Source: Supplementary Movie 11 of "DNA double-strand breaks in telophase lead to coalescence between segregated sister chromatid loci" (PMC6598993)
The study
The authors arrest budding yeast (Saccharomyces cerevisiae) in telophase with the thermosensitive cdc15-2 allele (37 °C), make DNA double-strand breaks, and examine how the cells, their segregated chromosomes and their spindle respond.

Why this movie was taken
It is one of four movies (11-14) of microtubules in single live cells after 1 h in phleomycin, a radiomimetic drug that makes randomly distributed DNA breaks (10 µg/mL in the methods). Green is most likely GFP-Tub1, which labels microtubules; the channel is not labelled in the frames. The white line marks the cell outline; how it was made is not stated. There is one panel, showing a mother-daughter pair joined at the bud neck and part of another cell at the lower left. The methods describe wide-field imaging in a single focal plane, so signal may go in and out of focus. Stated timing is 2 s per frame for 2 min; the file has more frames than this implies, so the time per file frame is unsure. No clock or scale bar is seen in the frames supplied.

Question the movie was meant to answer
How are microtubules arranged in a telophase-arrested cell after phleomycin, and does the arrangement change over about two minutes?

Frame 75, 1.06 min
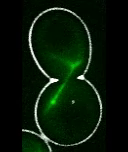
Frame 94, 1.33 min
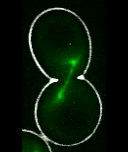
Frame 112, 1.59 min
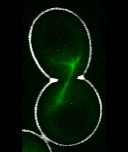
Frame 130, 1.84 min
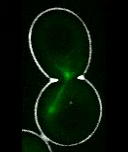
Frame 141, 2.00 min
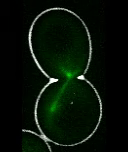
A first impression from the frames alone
The lower pole surges first, stretches the spindle, and the upper pole catches up. Seen: between 1.66 and 1.71 min the lower pole moves clearly farther than the upper, and projected length rises by roughly a tenth. It then shrinks back by 1.84 min as the upper pole continues into the neck. The earlier note compared only the ends of the interval and called it pure translation. Inference: a leading pole that stretches the bundle fits pulling from the lower compartment on an elastic or drag-loaded spindle. Pushing by upper astral arms should compress the bundle first. The sign of the length change at the start of each step could therefore separate pull from push without resolving cortical contacts. The lower pole is elongated and diffuse at 1.71 min, so blur or tilt could exaggerate the stretch.

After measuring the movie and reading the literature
Spindle's two ends start moving together
In one yeast cell with damaged DNA, both ends of the spindle start a slide toward one half of the cell together; a 4-6% apparent lengthening appears only one image later and is too small and too rare to tell pulling from pushing.

Three tests that the mechanism needs could not be run: true 3D spindle length, an undamaged control movie with labelled microtubules, and a dynein mutant. A fourth, whether focus loss generally explains length changes, came out negative.

The idea was that when this damaged, telophase-arrested spindle slides toward the lower cell body, the lower pole goes first and stretches the bundle by about a tenth, after which the upper pole catches up. That order would favour pulling from below.

The slide is real: about 10 px along the axis, with the upper pole entering the neck. The order is not as described. The file contains 58 distinct images. Across the stated interval (frames 117 to 121) the upper pole moves 4.8-5.0 px and the lower 4.2-4.8 px, and length stays level or falls slightly. A 10% stretch added to a real frame was recovered as 8-9%, even with the lower half blurred, so it would have been seen. The lower pole is then a streak without a clear spot, which may have misled the reader; that is inference.

A smaller event follows one image later. From 121 to 123 the lower pole outruns the upper and projected length rises 4.5-5.8%, then declines by frame 130. This has the described shape at half the size. It is under 2.3 SD of ordinary step-to-step change. Blur alone would shorten, not lengthen, the measured distance; noise, tilt or a real small stretch remain.

Repeats are few. Lengthening of at least 1 px occurs at 0-1 of 9 onsets of downward shifts and 1-2 of 10-11 large downward steps. In this same shift the step 128-130 has the opposite sign. Pole velocities correlate only at lag 0 (0.71-0.81).

Movie 13, the one other testable cell, is mixed. Its poles move in phase (r = 0.93), but 2-4 of 9 large steps lengthen by 2-5%, one or two of them well above its step noise, while that spindle is also slowly elongating. A compliant spindle is therefore not excluded, at about 10%.

The source paper reports shortened, dynamic, star-like spindles and draws inward astral forces, with no pole-by-pole motion. The nearest opened paper finds wild-type metaphase spindles crossing the neck without length change.

Conclusion, for this cell only: the claimed onset stretch is absent; pull versus push is undecided.

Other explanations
1. Real small stretch because the leading pole is pulled: about 15%. For: three trackers agree at 121-123; gradual relaxation; in Movie 13, 2-4 of 9 large steps also lengthen 2-5%. Against: 1-2 of 10-11 large downward steps here; not at onset; opposite sign at 128-130.

2. Change of tilt or peak wander along the streak accounts for the 4-6%: plausible, untestable without z. Against: no overall link between brightness and length change.

3. Measurement noise for the 4-6%: plausible; under 2.3 SD, rank 1st or 4th of 57.

4. Pushing by upper astral arms: not excluded. Arms are visible; the expected onset compression is not clear either (0 to -0.3 px).

5. Drift or display: unlikely. Outline shift is at most 1.25 px and length is independent of drift; bleaching (mean green 53 to 10) lowers precision.

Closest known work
Nearest: PMC5584168 (passages opened): wild-type metaphase-arrested spindles move between mother and bud with no change in shape or length; without She1 they bend, collapse or break, and broken halves stretch apart when pulled through the neck, reduced by dyn1 deletion. Same: spindle passage through the neck; stretch as a sign of pulling. Differs: metaphase, no DNA damage, minute-scale frames. Left as new: at most an unproved 4-6% length change in a damaged telophase spindle.

PMC6080947 (passages opened): dynein moves spindles by microtubule sliding or capture-shrinkage. No pole-by-pole length analysis in the passages read; no damage.

PMC6598993: source, opened. PMC12604858 and PMC11253511: abstracts only, late-mitosis breaks.

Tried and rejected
Half-maximum edge of the lower end: failed, astral glow keeps the profile above threshold. Narrow-smoothing peaks: unreliable when the lower pole is diffuse (jump to 31.3 px at frame 111). Lower-pole lead by cross-correlation: none at one image. Rule that downward shifts begin with lengthening: 0-1 of 9 onsets. Focus loss as a general cause of length change: no correlation, so my earlier label 'artefact' was withdrawn.

